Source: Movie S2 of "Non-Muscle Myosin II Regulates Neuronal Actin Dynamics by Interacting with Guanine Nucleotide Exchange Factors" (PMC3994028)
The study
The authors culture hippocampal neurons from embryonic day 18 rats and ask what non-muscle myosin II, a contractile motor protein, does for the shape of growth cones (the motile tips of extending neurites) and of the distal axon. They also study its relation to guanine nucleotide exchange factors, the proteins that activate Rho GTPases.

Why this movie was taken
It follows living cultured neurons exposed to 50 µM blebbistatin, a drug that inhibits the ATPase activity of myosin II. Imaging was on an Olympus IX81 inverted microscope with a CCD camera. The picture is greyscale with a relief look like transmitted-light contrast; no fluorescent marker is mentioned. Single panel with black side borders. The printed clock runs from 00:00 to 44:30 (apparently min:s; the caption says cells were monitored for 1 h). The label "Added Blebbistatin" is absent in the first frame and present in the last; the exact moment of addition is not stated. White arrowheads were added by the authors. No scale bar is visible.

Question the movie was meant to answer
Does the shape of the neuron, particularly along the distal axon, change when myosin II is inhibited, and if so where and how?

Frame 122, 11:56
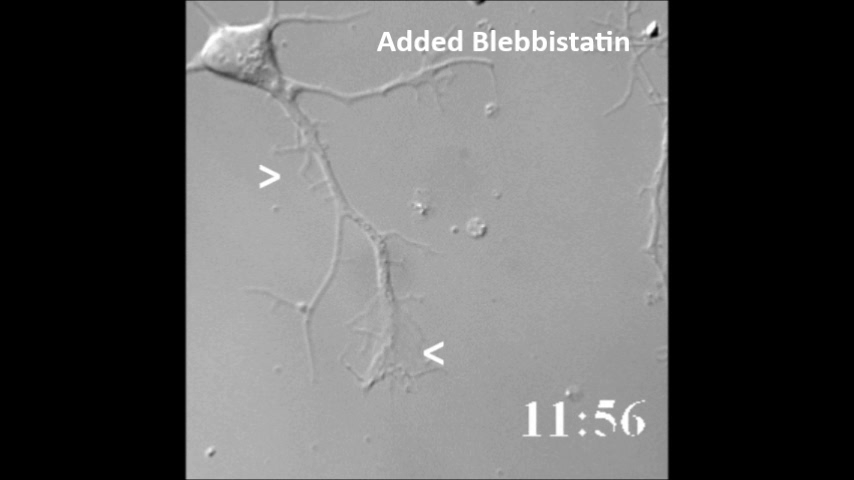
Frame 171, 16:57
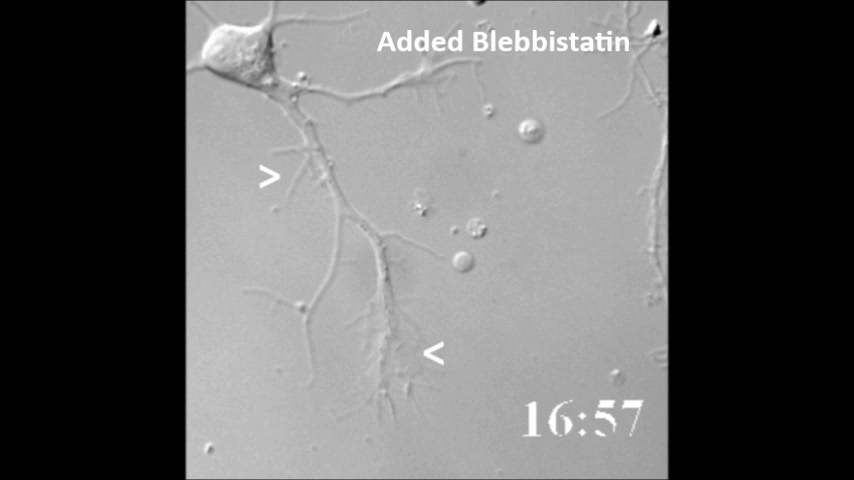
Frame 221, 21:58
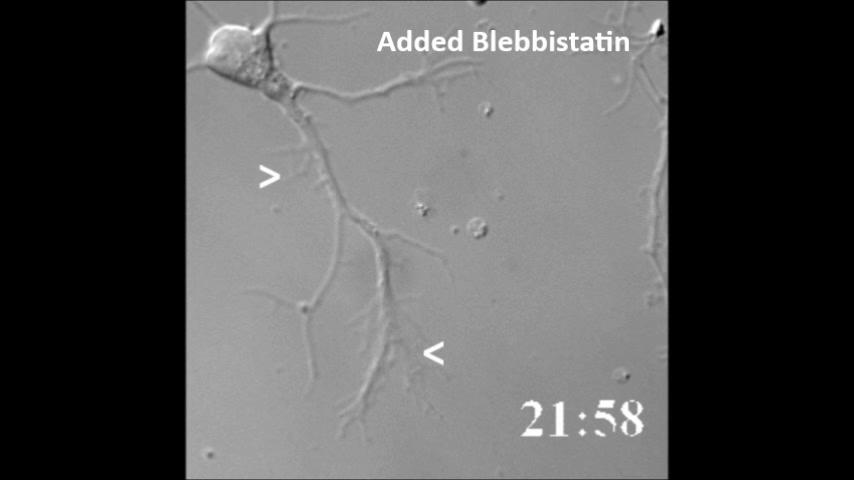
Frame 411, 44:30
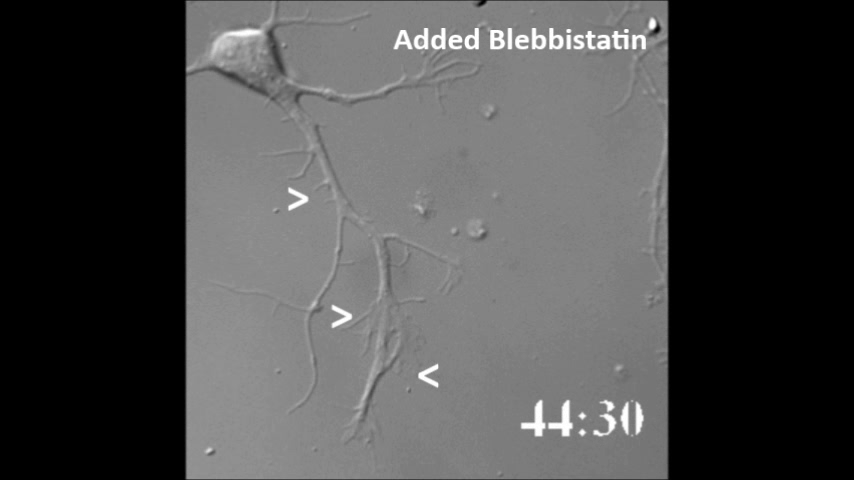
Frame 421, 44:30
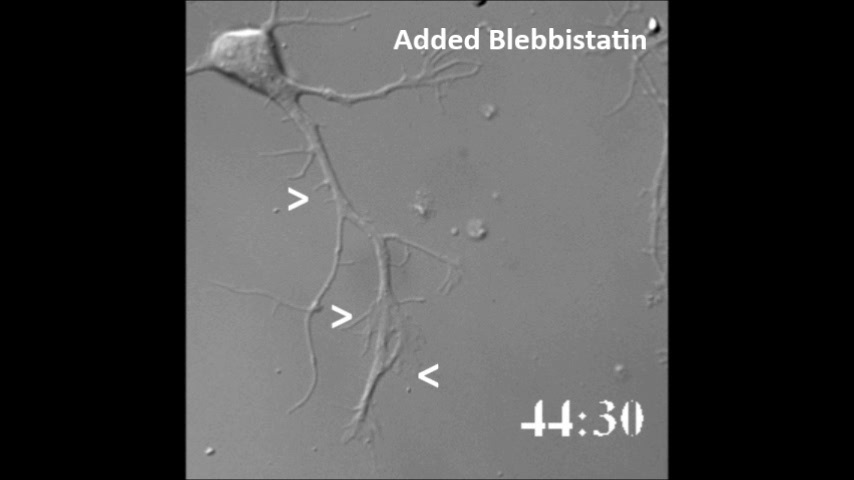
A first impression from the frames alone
A short-lived axon tip spike marks the direction and the outer limit that the axon later fills in. Seen: at 18:57 the cone condenses into one high-relief spike angled toward the thin branch's side. A minute later it has splayed into a broad front with side hooks, and by 20:57 it is narrow again in the same direction. By eye, the tip of the cord at 43:30-44:30 lies close to where the spike ended at 18:57, and forked filopodia reached about the same level at 21:58. The outer reach was therefore set early, and the following 20-plus minutes mostly consolidated ground behind it. Established: microtubule capture along a favoured actin bundle can steer a growth cone. Inference: the spike left a memory of its path (an adhesion, an actin track or a captured microtubule) that survived the splaying, even with myosin II inhibited.

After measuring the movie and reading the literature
Brief axon spike fails to set growth limit
In one nerve cell given a myosin blocker, the tip briefly formed a spike pointing roughly where the axon later grew, but the axon went past the spike's end and a finger present from the start matched its line better.

The claim that the spike set the axon's outer limit is contradicted, and the claim that it was a special predictor is not supported. The mechanism, and any role of the drug, cannot be tested: there is no marker and no untreated movie. All this is one spike, on one axon, in one cell.

What is seen is real. At 18:57 the tip is one 85 px spike leaning towards the thin branch. It is absent a minute earlier, splayed with side hooks a minute later, and narrow again at 20:57. The file holds only 42 pictures, so the spike is a single exposure, and there is a gap from 24:58 to 29:21. Drift is 3 px or less.

The limit fails. In 5 of 21 later pictures the tip is 15-18 px past the spike end. The close match at 44:30, +2 px, is where the movie stops.

Direction is more balanced. The late shaft as a whole leans 20 deg against the spike's 39 deg. Its outermost stretch leans 29-37 deg in 7 of 8 pictures, which is close to the spike. But the spike is not unique. Among 16 earlier tracings 8 fit better, though six of the 16 are probably one left-hand process seen repeatedly. With that counted once, 3 of 11 distinct protrusions beat the spike on angle, 3 of 11 on distance and 2 of 11 on both. The left-hand process was there in the first picture, before the drug label. The spike therefore ranks above most protrusions, but not first. Tracing was not blind.

The revisiting is also less special than it looks. Ends came within 6 and 2 px at 20:57 and 21:58, and 11 of 21 later ends lay within about 10 px. Yet 3 of 19 other ends were revisited within 2-3 px, two of them where no shaft formed.

In Movie S1, one process under the same drug also alternates between streak and splay. It roughly follows an early streak's direction, then grows far beyond its end (by eye). The limit is thus repeated in 0 of 1 movie.

The source paper already reports spikes that evolve into neurites. Its Figs 1-3, 7 and S4 show no tip track. The nearest opened paper describes protrusion, engorgement and consolidation, with blebbistatin lengthening actin bundles. The best account is an existing bias to one side with consolidation behind many protrusions; that averaging is inference. What remains is a small curiosity, revisiting of one zone, with no new biology established.

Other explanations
(1) Spike leaves a path memory (adhesion, actin track, captured microtubule), about 10%. For: return to 2-6 px within 3 min, similar lean of the outer shaft. Against: median line 19 deg off, end exceeded, an earlier process fits better, similar returns at ends with no later shaft. Untested: no marker.
(2) A substrate feature or the speck at about (369,439) holds the tip in this zone, about 12%. For: from 29:21 all 16 traced ends lie within 21 px of the spike end. Against: the tip passes the speck; substrate not visible. Untested.
(3) Drift, focus, tracing or duplicate-frame artefact, about 3%. Against: drift 3 px or less and spike plainly visible. For: held frames and the 4 min 23 s gap exaggerate continuity, and hand tracing was not blind.

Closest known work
Nearest opened paper: PMC7563147 (review, passages): axon growth by protrusion, engorgement by microtubules and consolidation of shaft; blebbistatin lengthens actin bundles. Same sequence; it does not discuss a single spike as predictor in the passages read.
PMC3994028 (source, passages): same movie, spikes evolving into neurites; direction and reach not tested.
PMC4485311 (review, passages): pioneer microtubules explore along filopodial actin; microtubules cannot be seen here.
PMC6225807 (model, passages): microtubule-actin-adhesion feedback in turning, with a chemical gradient.
PMC3012734 (opening only): filopodia orient outgrowth on patterned laminin.
Left as new: only the measured mismatch in one cell, and the unexplained revisiting of one zone. I claim no new biology.

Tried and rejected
Tracking at full time resolution: impossible (42 distinct pictures). One debris fiducial failed (correlation below 0.3); the thin-branch varicosity moved late and was not used. Automated ends hopped onto a speck at 17:57, 18:57, 23:58 and possibly 19:57, so early ends were hand-read. My first count, 8 of 16 protrusions better than the spike, treated repeat views as independent; collapsing them gives 3 of 11 and is the figure to use. In S1 only one of three debris pieces stayed reliable to the end (correlation 0.87 or more), so S1 is a by-eye comparison.

